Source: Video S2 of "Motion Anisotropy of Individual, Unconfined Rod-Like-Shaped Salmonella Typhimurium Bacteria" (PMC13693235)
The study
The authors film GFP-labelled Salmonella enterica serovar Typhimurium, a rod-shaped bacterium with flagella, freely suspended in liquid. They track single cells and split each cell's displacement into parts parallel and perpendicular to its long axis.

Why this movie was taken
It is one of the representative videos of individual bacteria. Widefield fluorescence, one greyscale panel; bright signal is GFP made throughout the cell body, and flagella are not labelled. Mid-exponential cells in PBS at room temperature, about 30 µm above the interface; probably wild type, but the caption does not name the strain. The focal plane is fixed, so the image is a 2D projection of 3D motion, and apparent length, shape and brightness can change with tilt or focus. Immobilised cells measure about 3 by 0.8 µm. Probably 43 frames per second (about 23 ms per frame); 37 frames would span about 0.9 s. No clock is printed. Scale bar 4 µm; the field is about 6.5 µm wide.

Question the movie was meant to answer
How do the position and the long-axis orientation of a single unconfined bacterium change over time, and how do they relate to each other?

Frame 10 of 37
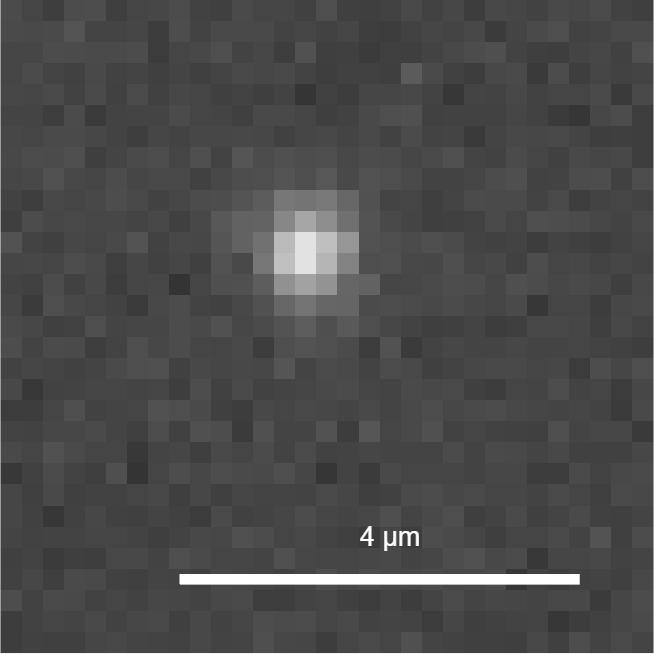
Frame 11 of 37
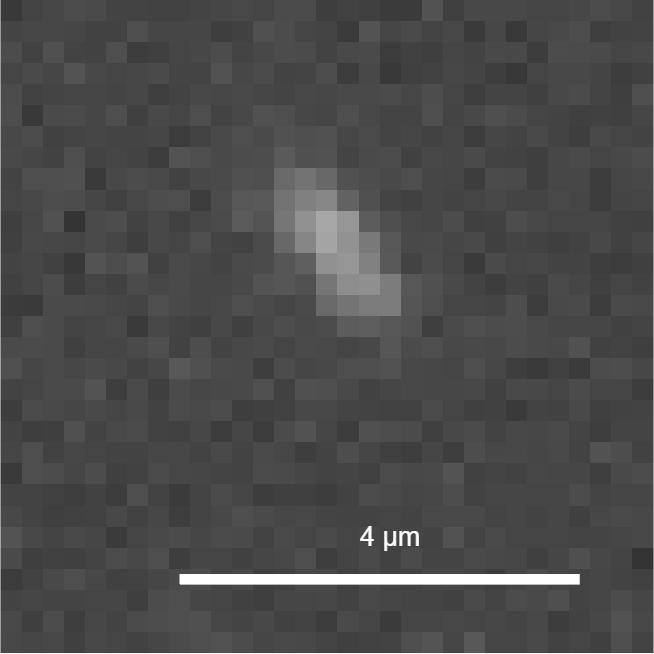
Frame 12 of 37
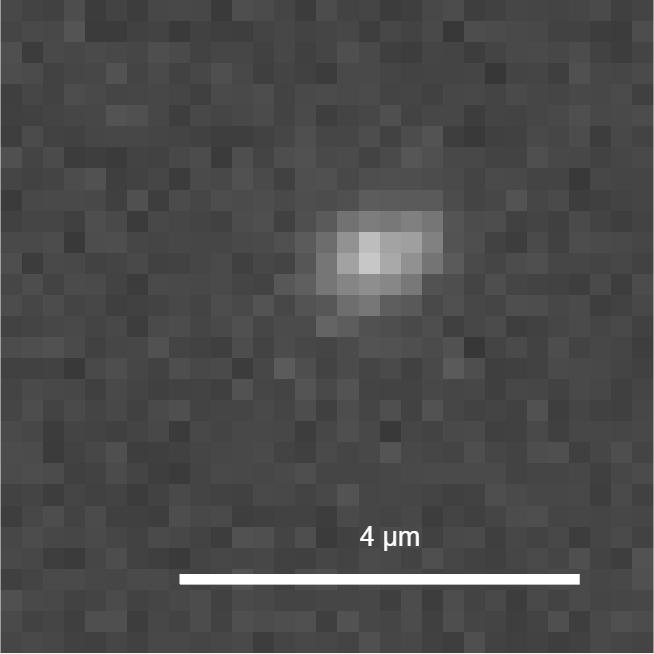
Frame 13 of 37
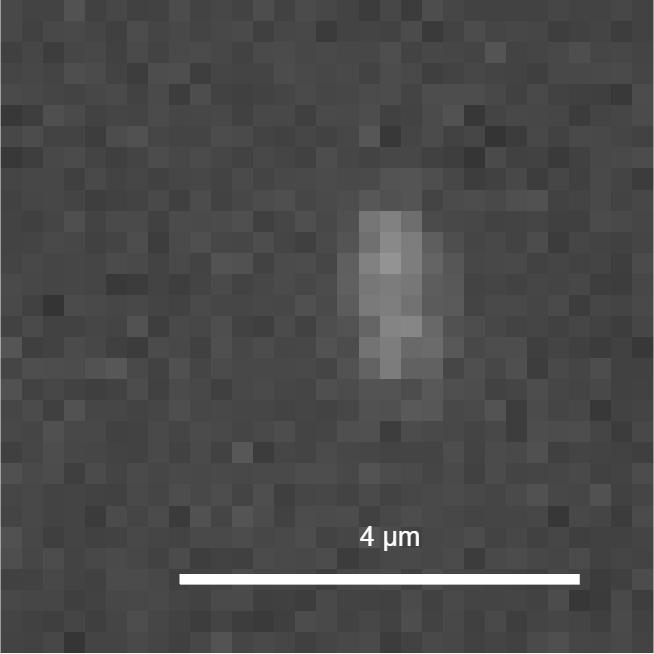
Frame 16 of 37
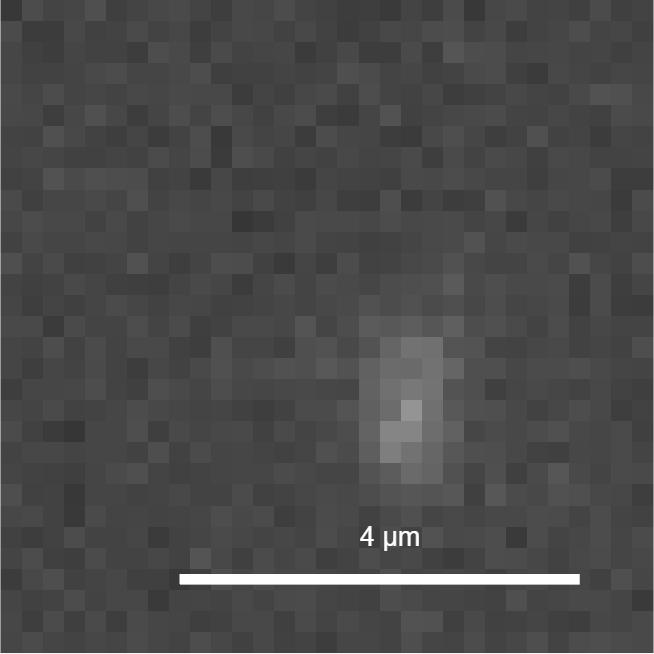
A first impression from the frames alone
The cell orbits almost in place on a circle about 1 µm in radius while staying near focus, far from any surface. Seen: from frame 10 to 23 the centre travels roughly 6 µm around one nearly closed loop. It ends only about 0.9 µm from where it started. Narrow, sharp body views recur throughout (frames 11, 14, 19, 20, 22), and equally compact, bright views appear at frames 10 and 23-24, about one loop apart. Inference: depth advance per loop was probably not many micrometres, so a helix with a long pitch seen down its axis, which the notes favour, should have left focus sooner. Established: swimming near a surface gives circles, usually much wider than this, and the cell is about 30 µm away from the interface. Thrust that is mostly sideways or rotational could make a cell spend its power orbiting. Causes could be a splayed or strongly off-axis bundle, few flagella, or an unlabelled partner, debris or tether. The depth of field is unknown, so the pitch limit is soft.

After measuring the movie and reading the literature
Swimming bacterium makes two tight turns near focus
In 1 of 6 movies, one freely swimming Salmonella cell circles twice in the same direction within a radius of about 0.6–0.9 µm, three to four turns per second; this may be a tight helix seen end-on, but its movement in depth, and so whether it really orbits in place, could not be measured.

One cell in one of six movies makes the loop. Between frames 10 and 24 its centre runs clockwise on the screen round a circle of radius 0.88 µm, travelling 5.85 µm and ending 0.69 µm from its start; a smaller turn in the same direction follows to frame 36. The same search finds closed loops in 14 of 22 windows here and in 0 of 189 windows of the other five movies, whose cells cross the field instead. One signed frequency, 3.4 Hz, carries 81% of the motion around a slow drift. Random-direction walks rarely or never match it; randomly signed turns do so in 0.65–3.2% of trials, and a simpler turning test gives only p = 0.07 for the loop itself. The cell is active, with a frame-to-frame diffusion coefficient about five times that of passive cells.

Whether it orbits 'almost in place' cannot be decided. Depth is uncalibrated. Blur falls before the loop, is flat during it and rises after. Fitted to a simulated 1.40 oil lens 30 µm into water, the whole movie suits steady passage of about 2 µm per loop, but stopping during the loop or dipping and returning suits it about equally well, and the loop frames alone prefer almost no advance. That last result goes against my reading and for the first reader's. Against a return on the same side, the cell is over twice as bright after focus as before at equal blur, more than the simulation predicts.

I still rate a tight helix seen nearly end-on highest, at 55%, because it needs no stop and restart. Stationary orbiting is about 25%, and an irregular or tumbling episode about 17%: body axis and displacement are hardly aligned, but tumbles usually last about 0.1 s. Flagella are unlabelled, so splayed bundles, tethers and partners are untested.

The paper already describes active cells without alignment and helical, precession-type tracks (Figures S12, S15–S17). The main figures could not be opened. Off-axis bundles make Salmonella wobble, and magnetotactic cocci swim on a helix of similar radius, about four times faster in turning. What remains is one measured loop, wider than the undulation in four of the five other movies. Multiplane tracking with labelled flagella would settle depth and cause.

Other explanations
(1) Near-stationary orbiting during the loop, as the first reader proposed, with depth motion before and after: ~25%. For: the loop-window fit prefers it. Against: the simulated lens is nearly flat within about ±0.75 µm of best focus, so the difference depends on an uncalibrated model; needs motion to stop and restart. (2) Tumble or irregular active motion with partly chance turns: ~17%. For: poor alignment; consistent-turn p = 0.07 for the loop; random-sign null 0.65–3.2%. Against: ~0.6 s of same-sense turning, where tumbles last about 0.1 s (E. coli). (3) Tether, debris or unlabelled partner: ~2%; not testable, though blur shows the cell is not held at one depth. (4) Passive Brownian motion: <1%; D about five times passive. (5) Aliasing: <1%; ~40 Hz at 0.9 µm would need >200 µm/s (arithmetic).

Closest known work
Nearest: PMC13693235 (source, opened): same organism and movies; helical, precession-type tracks and active unaligned cells described. Left over: one measured loop radius, rate and sense. PMC7010408 (opened at passages): magnetotactic cocci swim on a large helix of radius ~1 µm, pitch ~4 µm, period 72 ms with a small helix on top; similar radius and a path much longer than the advance, but another species, two bundles, about four times faster turning. PMC6126814 (opened at passages): Salmonella; an off-axis bundle causes body wobble, and bundle instability reduces distance per body turn; population averages, no single loop. PMC8291660 (opened at passages): E. coli tumbles are erratic motion in place lasting ~0.1 s. PMC6356978 (opened at passages): model of two rotating flagella; no passage on loop radius found. PMC4438609 (search abstract only): circles beside surfaces, different setting.

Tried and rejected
My first draft put the through-focus helix at 75%; the loop-window and alternative-model fits did not support that, so it is now 55%. Also checked: repeated frames (none in the five other movies; in the main movie fitted positions differ in every frame); bleaching (fitted brightness rises); saturation (cell peak ~153 above ~70 background; 255 is the scale bar). Focus wander as cause of the loop: formal centre error is tens of times below the radius in frames 6–30; a shift of the fitted centre with tilt was not simulated. Drift cannot be tested with one cell in a 6.5 µm crop. Tracks at dim starts and ends, and the start of the first 250 fps movie, are unreliable and most were excluded from checks.

